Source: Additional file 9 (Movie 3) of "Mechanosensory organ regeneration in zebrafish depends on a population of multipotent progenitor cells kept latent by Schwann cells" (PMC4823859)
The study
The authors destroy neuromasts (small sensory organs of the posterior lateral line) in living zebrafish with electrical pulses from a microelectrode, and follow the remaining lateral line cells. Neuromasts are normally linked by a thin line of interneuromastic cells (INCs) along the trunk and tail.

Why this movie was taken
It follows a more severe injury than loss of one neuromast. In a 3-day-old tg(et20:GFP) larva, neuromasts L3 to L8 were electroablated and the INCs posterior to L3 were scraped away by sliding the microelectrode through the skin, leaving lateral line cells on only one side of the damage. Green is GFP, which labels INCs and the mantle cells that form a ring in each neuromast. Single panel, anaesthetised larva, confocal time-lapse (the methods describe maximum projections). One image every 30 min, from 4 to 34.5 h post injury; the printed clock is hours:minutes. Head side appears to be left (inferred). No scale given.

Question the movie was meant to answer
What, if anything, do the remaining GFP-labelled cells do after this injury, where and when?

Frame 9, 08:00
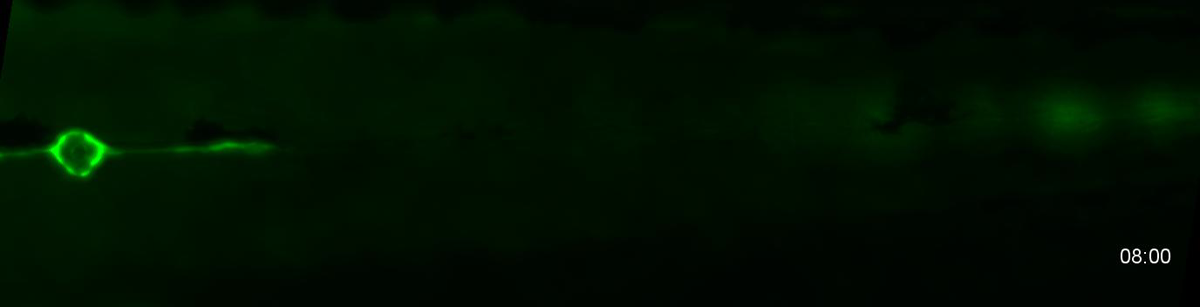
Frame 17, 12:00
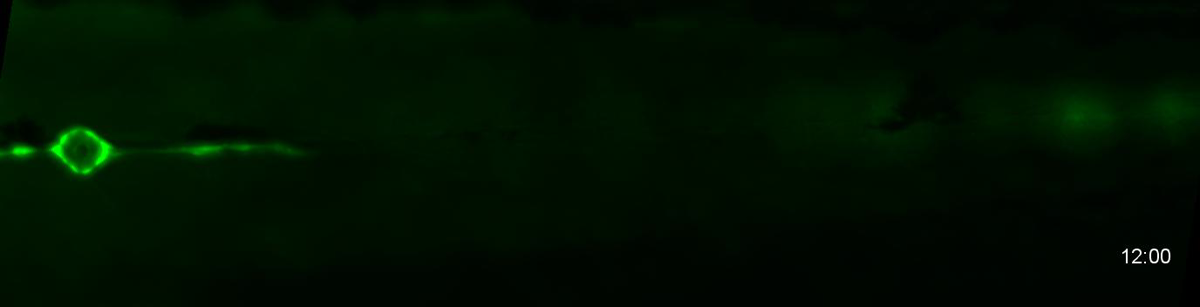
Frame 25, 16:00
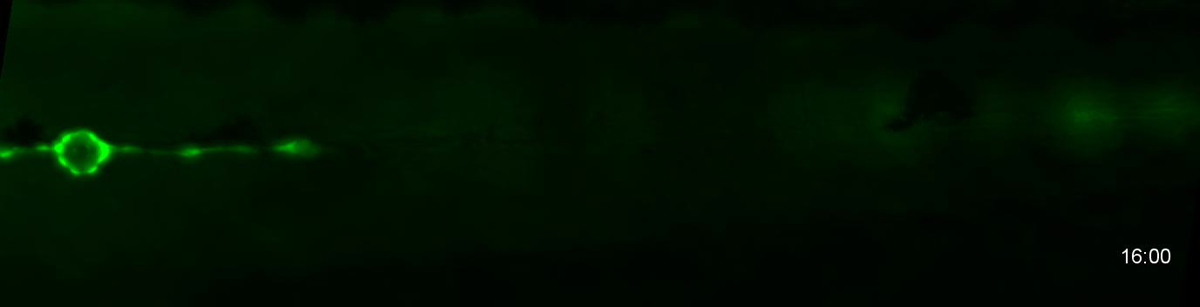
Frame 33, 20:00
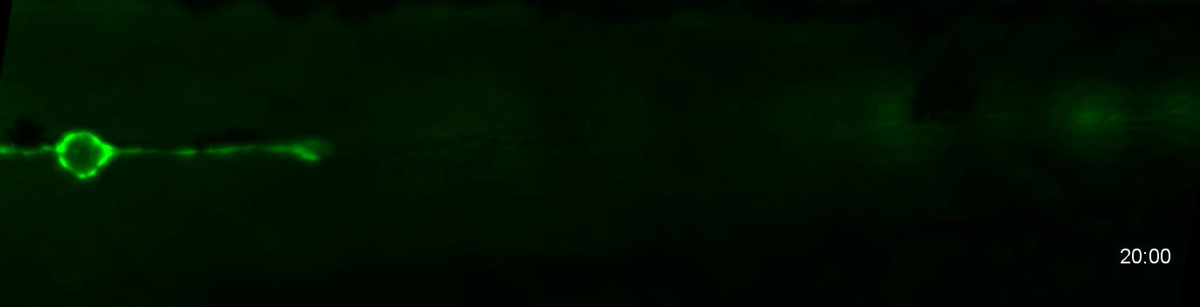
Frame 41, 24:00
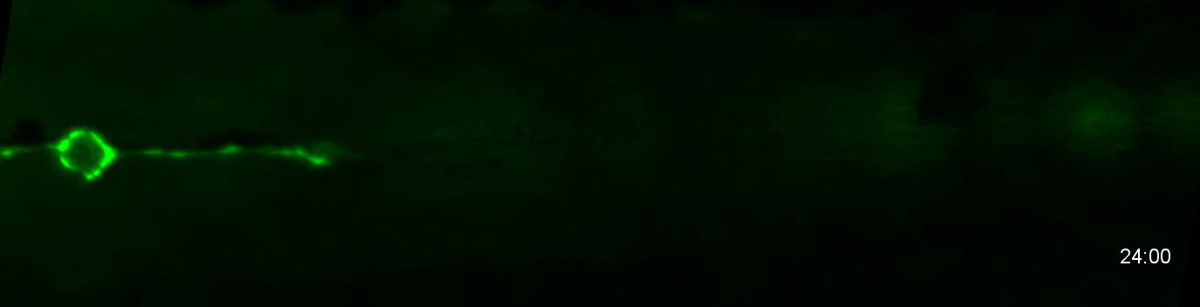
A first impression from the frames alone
A small INC may be absorbed into the mantle ring of the intact organ. Seen: a compact bright INC (12:00) lengthens and is two bodies by 13:30. The smaller one travels to the head-side pole and touches the ring by about 16:00. Around 18:30 the contact looks empty while the pole carries a rounded bright knob. A weak bead and process are visible again at 19:30-20:00. From about 21:00 no separate small body remains between the larger INC and the ring, while a thick bead stays at the head-dorsal part of the ring for the next hours. Inference: the cell may have joined the mantle ring, which would be cell traffic from chain to organ on the uninjured side. The earlier note found no clear evidence of joining, but the later disappearance of the body reopens this. Merging with the larger INC or flattening out of sight are alternatives.

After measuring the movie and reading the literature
A small cell touches the ring, then vanishes
In one larva, one small fluorescent body in the chain of cells beside a surviving sense organ drifts to the organ's edge and disappears, but the organ gains no extra light that can be tied to it, so the movie does not show that the body joined the organ.

The decisive test, following a nucleus into the ring, cannot be run: there is no nuclear label, frames are 30 min apart, and only one event in one larva exists.

The reader saw something real. On the head side of the surviving neuromast, L2 in the paper's Fig. 4, a compact bright interneuromastic cell at 12:00 lengthens and is two bodies by 13:30. The smaller one moves about 20 pixels to the organ's head pole and touches it by 15:00-15:30. Its light is about two to four times that of the empty chain. Rounding, stretching and splitting suggests cell division, which is inference; the paper shows that a chain cell away from the wound can divide and stay in the chain.

After first contact the body is separate again, a compact bead at 16:30. It stretches onto the pole at 17:00 and is gone by 18:00. At 19:30-20:30 a stub sits on the pole with a weaker bead farther out. From 21:00 to 23:00 the chain there is empty.

Did it join? Evidence leans against. The thick bead at the head pole, taken as the absorbed cell, is present from 4 h and drifts dorsally. The pole put out stubs in four episodes, at least two without any visitor. Adding a copy of the bead's light (9,878 units) to the head side of the ring, with saturation, raises that half by 4,990-9,749. The real rise was 4,238, below most intervals of equal length, and the tail half rose 5,153.

Joining is not excluded. The real rise is only just below the lowest simulated one. The whole ring gained 9,390, though this is ordinary for the movie. The pole and the rest of the ring brighten briefly as the bead goes, the dorsal head sector keeps brightening, and the lost light does not appear at the larger cell, which is cut by the frame edge. I put touching followed by flattening or withdrawal at about 60%, and joining at about 20%.

The other two movies contain no intact ring. The source does not mention the event; its counts of L2 and L4 after a milder injury match controls, but would miss one cell. The nearest result is PMC3957165: in the same reporter, without Schwann cells, interneuromastic cells move into and out of forming neuromasts. What is left as new is one contact with an intact ring. Photoconverting one head-side cell, with 5-min 3D imaging and mantle nucleus counts, would decide it.

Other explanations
1) Incorporation into the mantle ring, about 20%. For: gap flux falls 17,720 to 7,787 from 16:30 to 18:00 while the pole rises 61,476 to 65,887 by 17:30 and the rest of the ring 78,550 to 85,411; gap and pole changes anticorrelate (r=-0.56, against -0.16 on the tail side), partly expected from centring jitter; the dorsal-head sector climbs 36,786, 41,288, 44,807, 47,393, 52,961 over successive windows; head/tail flux ratio ends above its start (0.921, 0.909, 0.966, then 0.960 at 21:00-23:00 and 1.059 at 27:30-31:00). Against: the pole rise is transient; the ratio after the loss (0.960) equals that just before the visit (0.966); the dorsal rise starts before the loss and the mid sector falls 17,052 to 10,363, as when a bead shifts dorsally; injection test above. 2) The body is a moving cytoplasmic bulge of one long INC, about 13%: cytoplasmic label, thin thread between bodies. 3) Death or leaving focus, about 7%: no fragments seen; a projection makes focus loss less likely. 4) Splice, drift or bleaching: rejected; background stays at 23-26 counts.

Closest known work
Nearest: PMC3957165 (opened in passages): time-lapse in the same SqET20:gfp reporter; without Schwann cells INCs proliferate, are highly motile and 'migrate into and out of the forming neuromasts'; controls show no proliferation and little migration. Same: reporter, movement between chain and organ. Different: forming organs, Schwann-cell depletion. Left as new: only approach to, and contact with, an intact mature ring on the uninjured side, 1 event; entry itself is not shown. PMC4823859 (source, opened): INCs build new neuromasts; neighbour composition unchanged. PMC9285731 (opened in passages): opposite direction, labelled cells left the organ in 2 of 31 larvae. PMC5903862 (opened in passages): half-ablated neuromasts recover equally well without flanking INCs. PMC12190914, PMC5617629 (opened in passages): mantle stem-cell roles; no INC entry into an intact zebrafish ring in passages read.

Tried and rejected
First registration used the whole ring mask; redone on the tail-side part to avoid bias from the head pole (accumulated offset reaches 1-2.5 px late, so 11-24 h is relied on). Light conservation cannot be closed: the larger INC is cut by the frame's left edge (x about -80) and the pole is saturated; the injection test was added to measure how much saturation hides. The small pole box alone (-2,010) was not used as proof because a bead shifting dorsally would leave it. Bead counting around the ring (4-7 peaks in nearly all sampled times) is too unstable to detect one cell. A peak at 222-240 deg at 16:00-23:30 looked new, but one at 213-219 deg existed at 7:00-11:30. Gap-pole anticorrelation was not used as proof (jitter). Gained views saturate the ring and exaggerate contact.

